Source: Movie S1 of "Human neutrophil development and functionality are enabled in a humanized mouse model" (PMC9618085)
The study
The authors engineered immunodeficient MISTRG mice, which carry several human cytokine genes, by replacing mouse G-CSF with human G-CSF and deleting the mouse G-CSF receptor (MISTRGGR-/-). Newborns receive human CD34+ blood stem and progenitor cells. The authors then examine the human neutrophils found in these mice.

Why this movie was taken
It is part of an ex vivo chemotaxis test. Human neutrophils were isolated by positive selection from the bone marrow of engrafted MISTRGGR-/- mice and filmed in an EZ-TAXIScan chamber at 37 °C. About 10,000 cells were loaded into the lower reservoir and 1 µL of 1 µM IL-8 into the upper reservoir. It is a single transmitted-light view with no fluorescent marker; colours do not report a molecule. The methods give one image every 30 s for 20 min, which fits the 41 frames. No clock or scale bar is visible in the frames supplied. Movies S3-4 show neutrophils from fresh human bone marrow for comparison.

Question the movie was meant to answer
How do these cells behave when IL-8 is placed on the opposite side of the chamber, and do they show any preferred direction or speed of movement?

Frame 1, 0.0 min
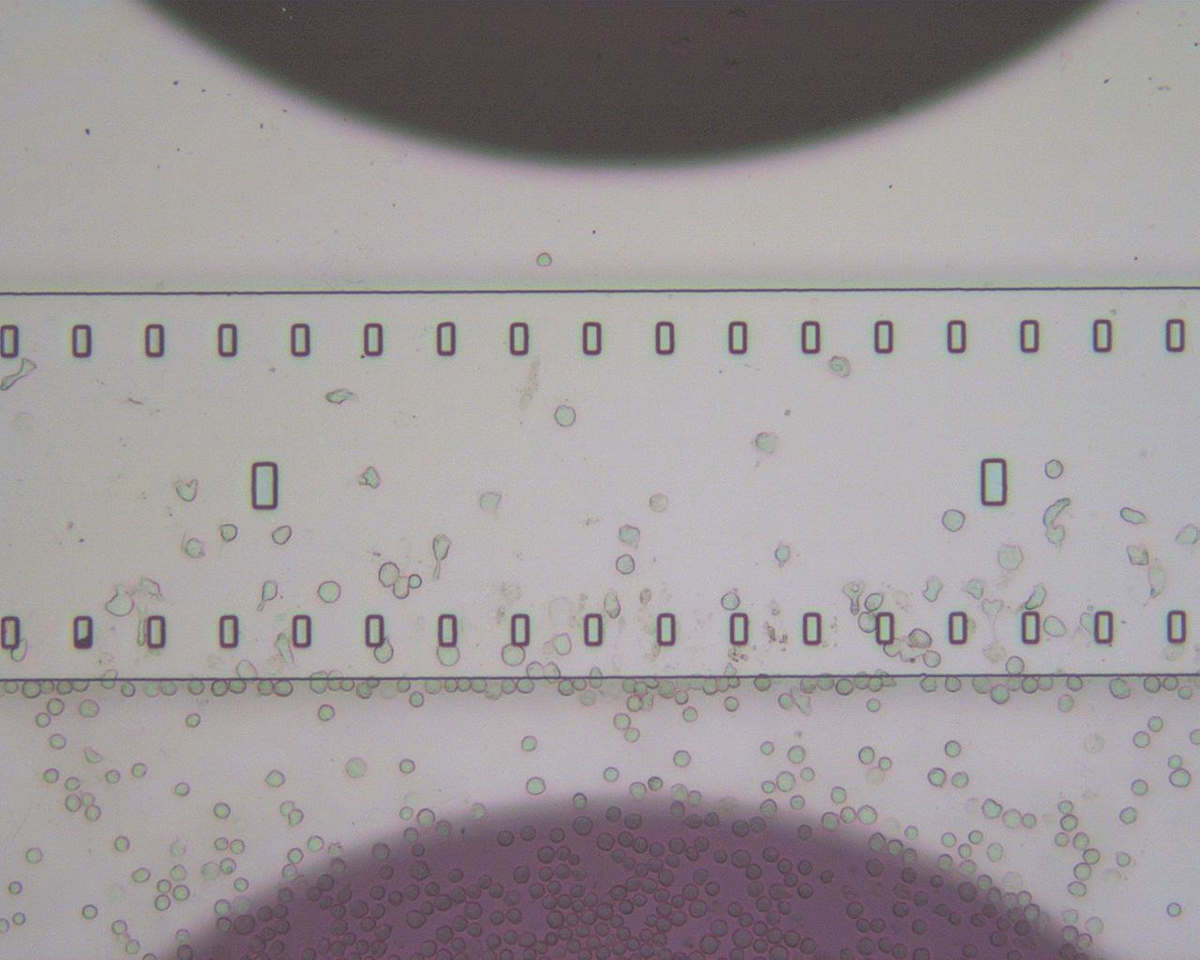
Human neutrophils, raised in a mouse marrow that supplies human G-CSF and lacks the mouse G-CSF receptor, are being asked whether they can read a human chemokine gradient. IL-8 diffusing from the opposite reservoir should form a gradient across the shallow terrace between the two border lines. In mature neutrophils, IL-8 binds CXCR1 and CXCR2. Their Gi signalling drives Rac-dependent actin assembly at a leading edge facing the source, while RhoA and myosin contract the rear. A marrow sample may also hold less mature cells, which typically carry less CXCR2 and respond weakly.

Most cells are still round and apparently unpolarised, crowded in the loading reservoir and lined up along the terrace's near edge. A minority already occupy the terrace, mostly in its near half. Several of these have irregular or elongated bodies with narrow tails, the shape of cells that have broken symmetry and begun to crawl; a few lie close to the IL-8 side. Some have therefore probably responded before recording began, although loading flow could have carried others in, particularly the round ones. Shape alone shows neither direction nor speed, so whether these cells move toward IL-8, wander or stay put must come from the following frames.

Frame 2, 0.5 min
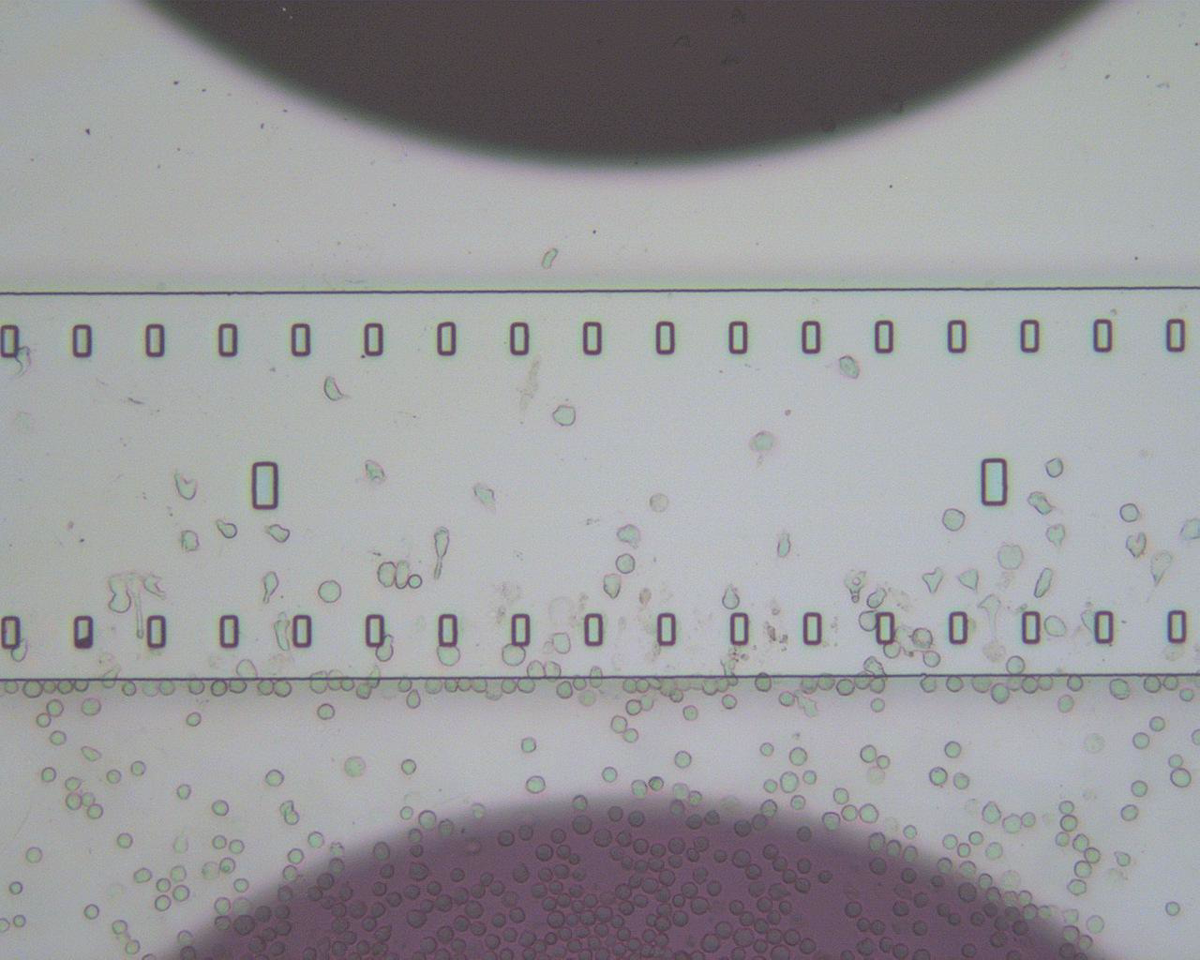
A subset of the neutrophils is crawling actively, and over this half minute most of the movers shift toward the IL-8 side. Several irregular cells near the row of posts closest to the loading edge advance by roughly half a cell diameter, a few by about a full one, while round cells beside them and most cells in the reservoir stay put. That difference argues against fluid drift and fits actin-driven protrusion with myosin-driven rear contraction. One interval is too short to establish a directional bias, and some cells move mainly sideways.

Polarity is still labile. A round cell beyond the far border elongates, while an elongated one on the terrace rounds up, probably as protrusive fronts form and collapse. One cell at the near edge appears to be squeezing onto the terrace. Another stretches forward with its long tail still in place, suggesting slow rear detachment. Most reservoir cells remain round, perhaps because little IL-8 reaches them or they are less responsive.

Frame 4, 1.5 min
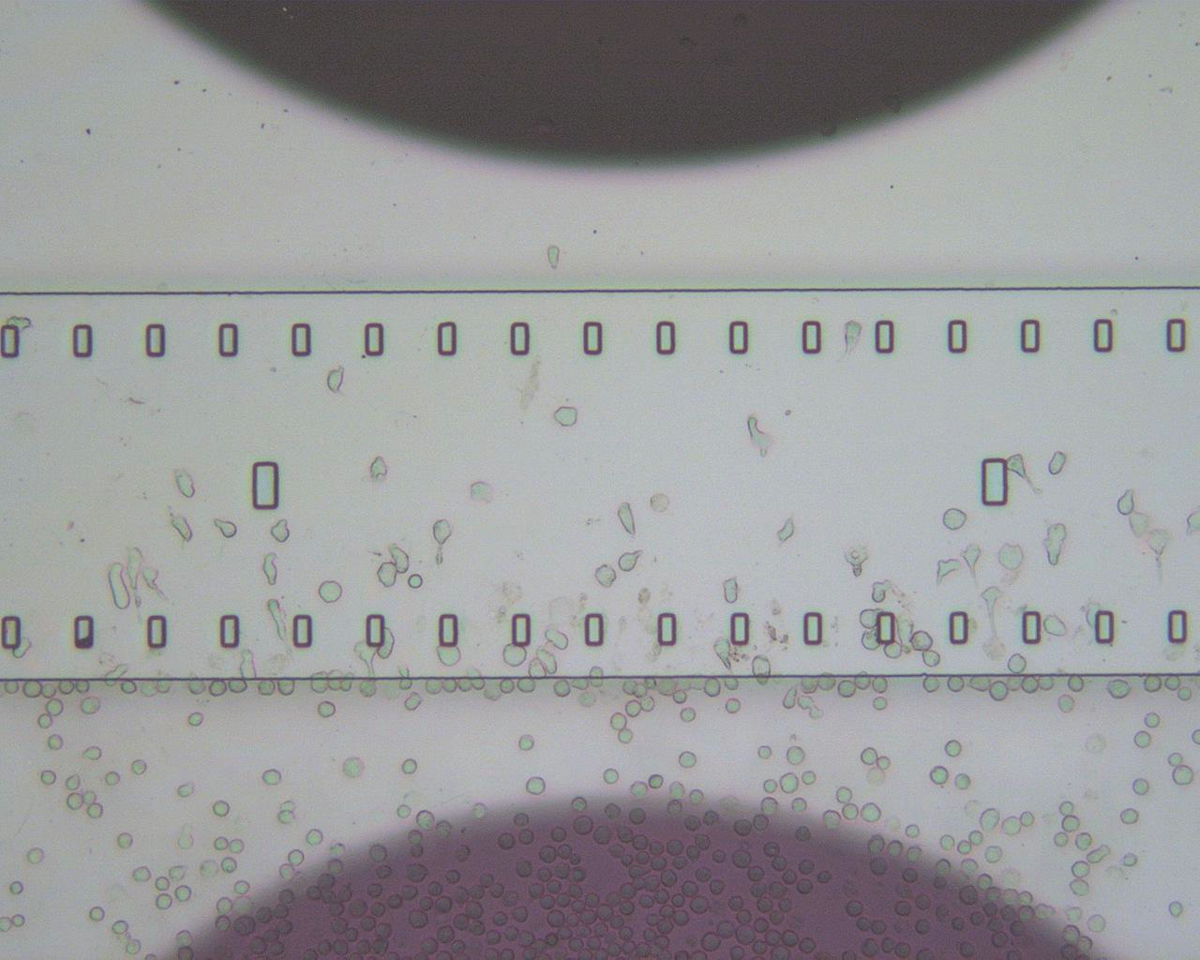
The directional bias now holds over a second, longer interval: the neutrophils that crawl mostly keep advancing toward IL-8, as expected if receptor signalling holds Rac-driven actin assembly at the up-gradient side. The fastest cover about one and a half to two cell diameters in this minute, roughly 20-25 µm if the terrace has the usual 260 µm length of this chamber [PMC5374612]. Two reach the far row of posts; another travels diagonally to a mid-terrace post, trailing a thin tail. Two rounded cells nearby elongate and begin to edge forward, so polarity is still being acquired.

Speed varies widely. A tailed cell by the near posts stays stretched from its anchored rear and barely advances, probably because rear adhesions are not releasing. Round neighbours stay put, again arguing against flow. The polarised cell beyond the far border mainly reorients, perhaps because the gradient is shallower there.

At the loading edge, another cell elongates across the border and enters the terrace, so recruitment continues, while most reservoir cells remain round and stationary.

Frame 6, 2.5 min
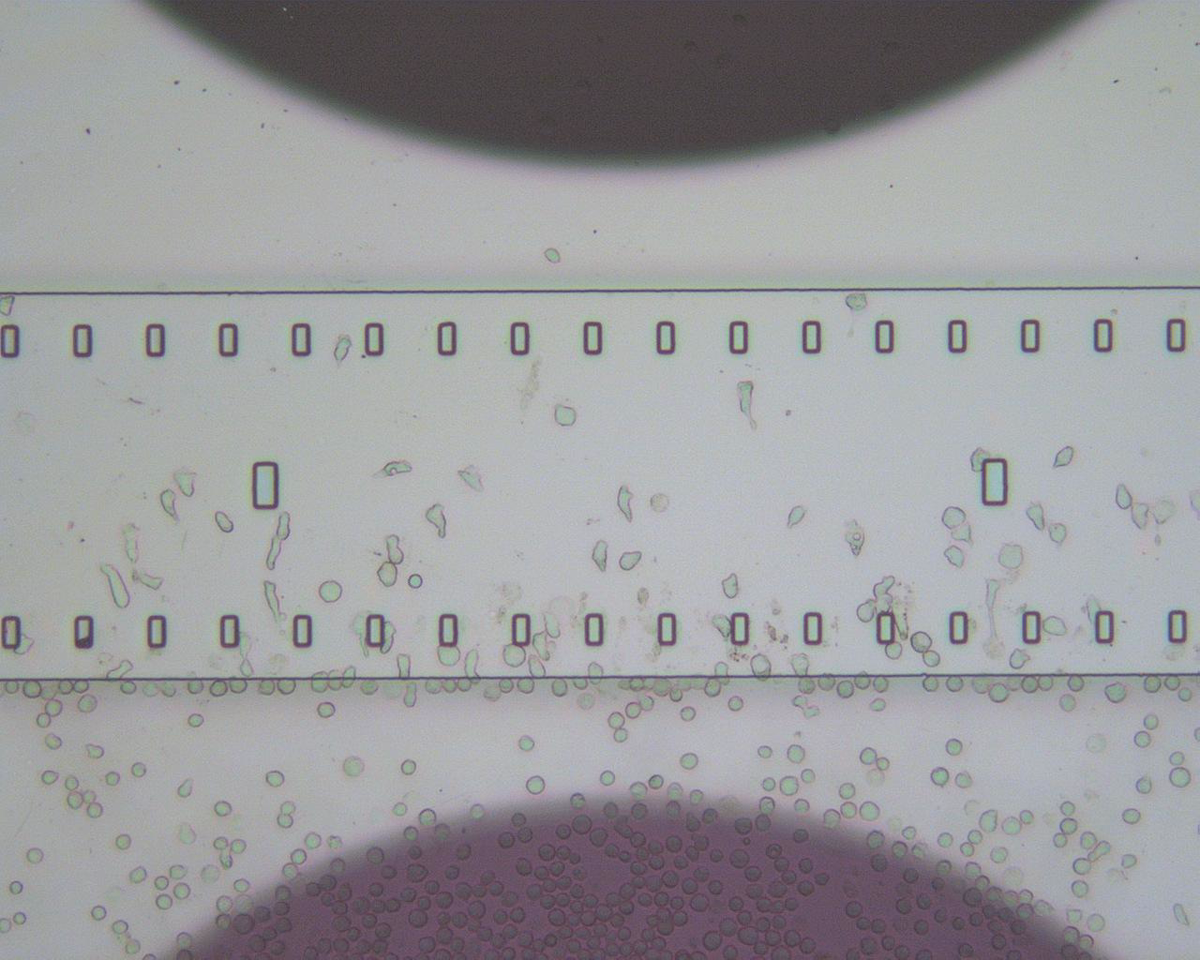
The crawling neutrophils keep their bias toward IL-8 for another minute, which suggests that the leaders have stable fronts rather than brief protrusions. Three cells in the far half of the terrace each gain about 1.5 cell diameters, at roughly the earlier pace. The most advanced passes the far posts and broadens just short of the border, its thin tail still behind it; none visibly crosses the border.

Steering is imperfect. One cell turns broadside to the gradient, and another crawls around the top of a mid-terrace post, moving mostly sideways, perhaps because adhesion to the wall temporarily outweighs the chemokine cue. The cell beyond the far border rounds up without advancing, so its earlier polarity was not sustained.

The cell anchored near the loading side lengthens slightly at its front while its rear stays fixed, strengthening the case for failed detachment. Several more cells push across the loading edge as irregular bodies, but most reservoir cells remain round and still.

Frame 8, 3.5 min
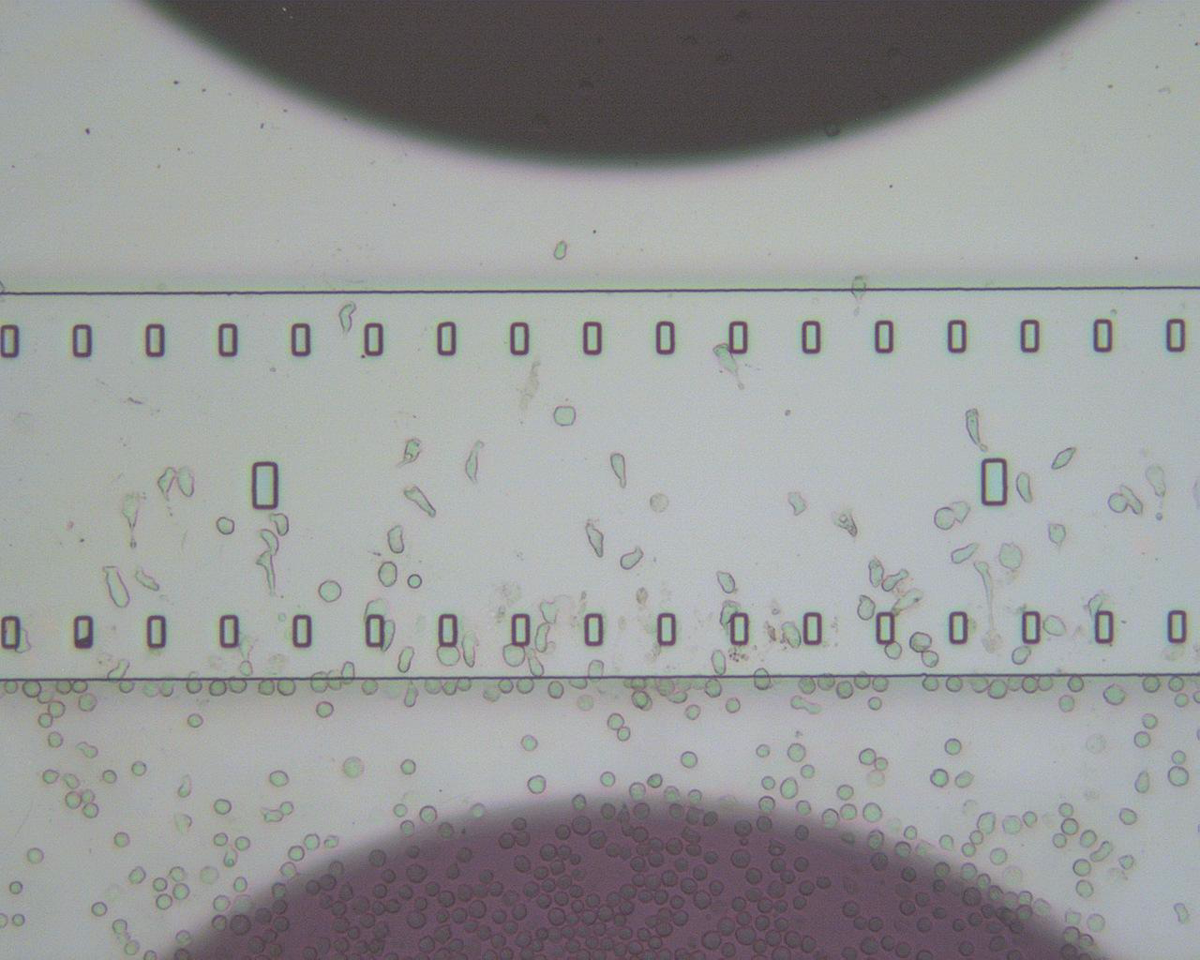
The leading neutrophils keep their fronts pointed at IL-8 long enough to reach the end of the terrace. The most advanced cell now straddles the far border, its narrow body and tail still behind it. Two followers reach or pass the far posts after gaining about 1.5 to 2 cell diameters, so the pace is sustained.

Misdirected cells can also correct course. The one skirting the mid-terrace post frees itself, then stretches up-gradient with a trailing tail, supporting the idea that the wall diverted it only briefly. The broadside cell likewise swings round and advances, probably because gradient sensing rebuilds its actin front on the IL-8 side.

The anchored cell extends its front by nearly another diameter while its rear stays put, so protrusion continues but detachment fails. Near the loading-side posts, a cluster of cells loosens as several elongate and edge forward. Round terrace cells and most reservoir cells remain still, so responsiveness stays uneven.

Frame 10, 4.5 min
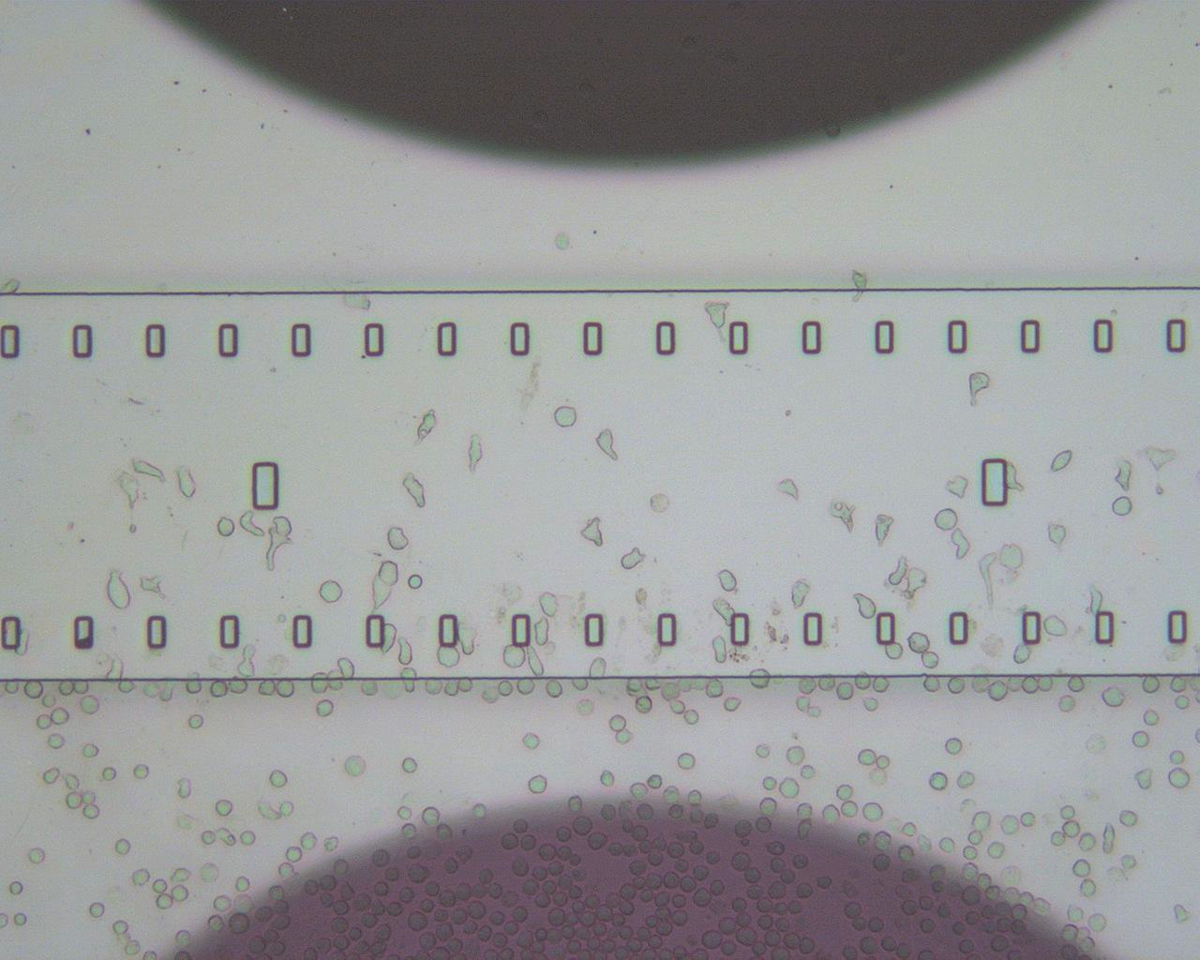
The leading neutrophils keep migrating up the gradient to the terrace's end, and the most advanced cell has almost cleared the far border, its tail no longer trailing visibly on the terrace. A follower gains about two diameters past the far posts and spreads a broad, fan-like front just short of the border, probably a Rac-driven lamellipodium. Another reaches the border and flattens along it. The isolated cell already beyond the border edges about half a diameter farther toward IL-8 and blurs, so some directional pull may persist there. The cell freed from the mid-terrace post shortens, draws in its tail, then advances about two diameters in all, consistent with rear contraction following protrusion.

The "anchored" cell now refines the earlier reading: its tail separates from a faint round body left near the loading-side posts and shortens while the front gains little. The rear can therefore release, though slowly; that body may be another cell or a remnant to which the tail had stuck.

Behind the leaders, cells leave the near-post clusters at different speeds, and one presses against a mid-terrace post. Most reservoir cells remain round and still.

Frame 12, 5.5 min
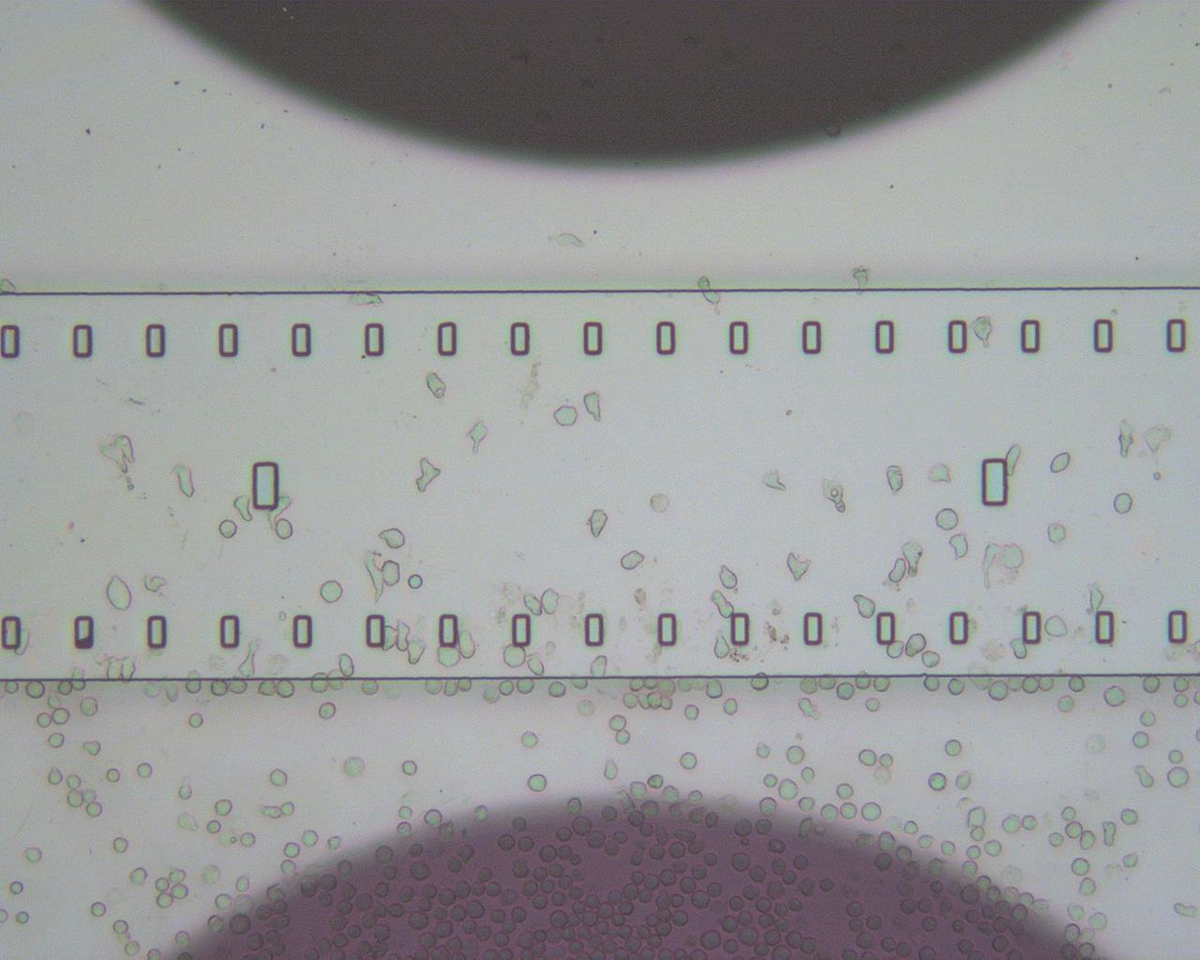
The cells with stable fronts keep climbing toward IL-8, and the second wave is now moving faster than the leaders did. Cells in the middle and far parts of the terrace gain about two diameters, and one reaches the far posts after roughly three, near 40 µm in this minute if the terrace is the usual 260 µm long [PMC5374612]. Another passes a round cell that stays in place, so again the movement is active crawling rather than flow.

The fan-fronted follower narrows and now straddles the far border with a pinched body and trailing tail. Its front has probably crossed while the rear is still being pulled up. The first cell across gains little further ground, and the cell farther beyond the border flattens out broadside without advancing, so directed movement appears weaker there.

Steering and responsiveness remain uneven: one mid-terrace cell stretches sideways, and others press against a mid-terrace post. At the loading edge, irregular cells continue to enter. A clump that appears just outside it within half a minute was more likely carried or settled there than formed by crawling.

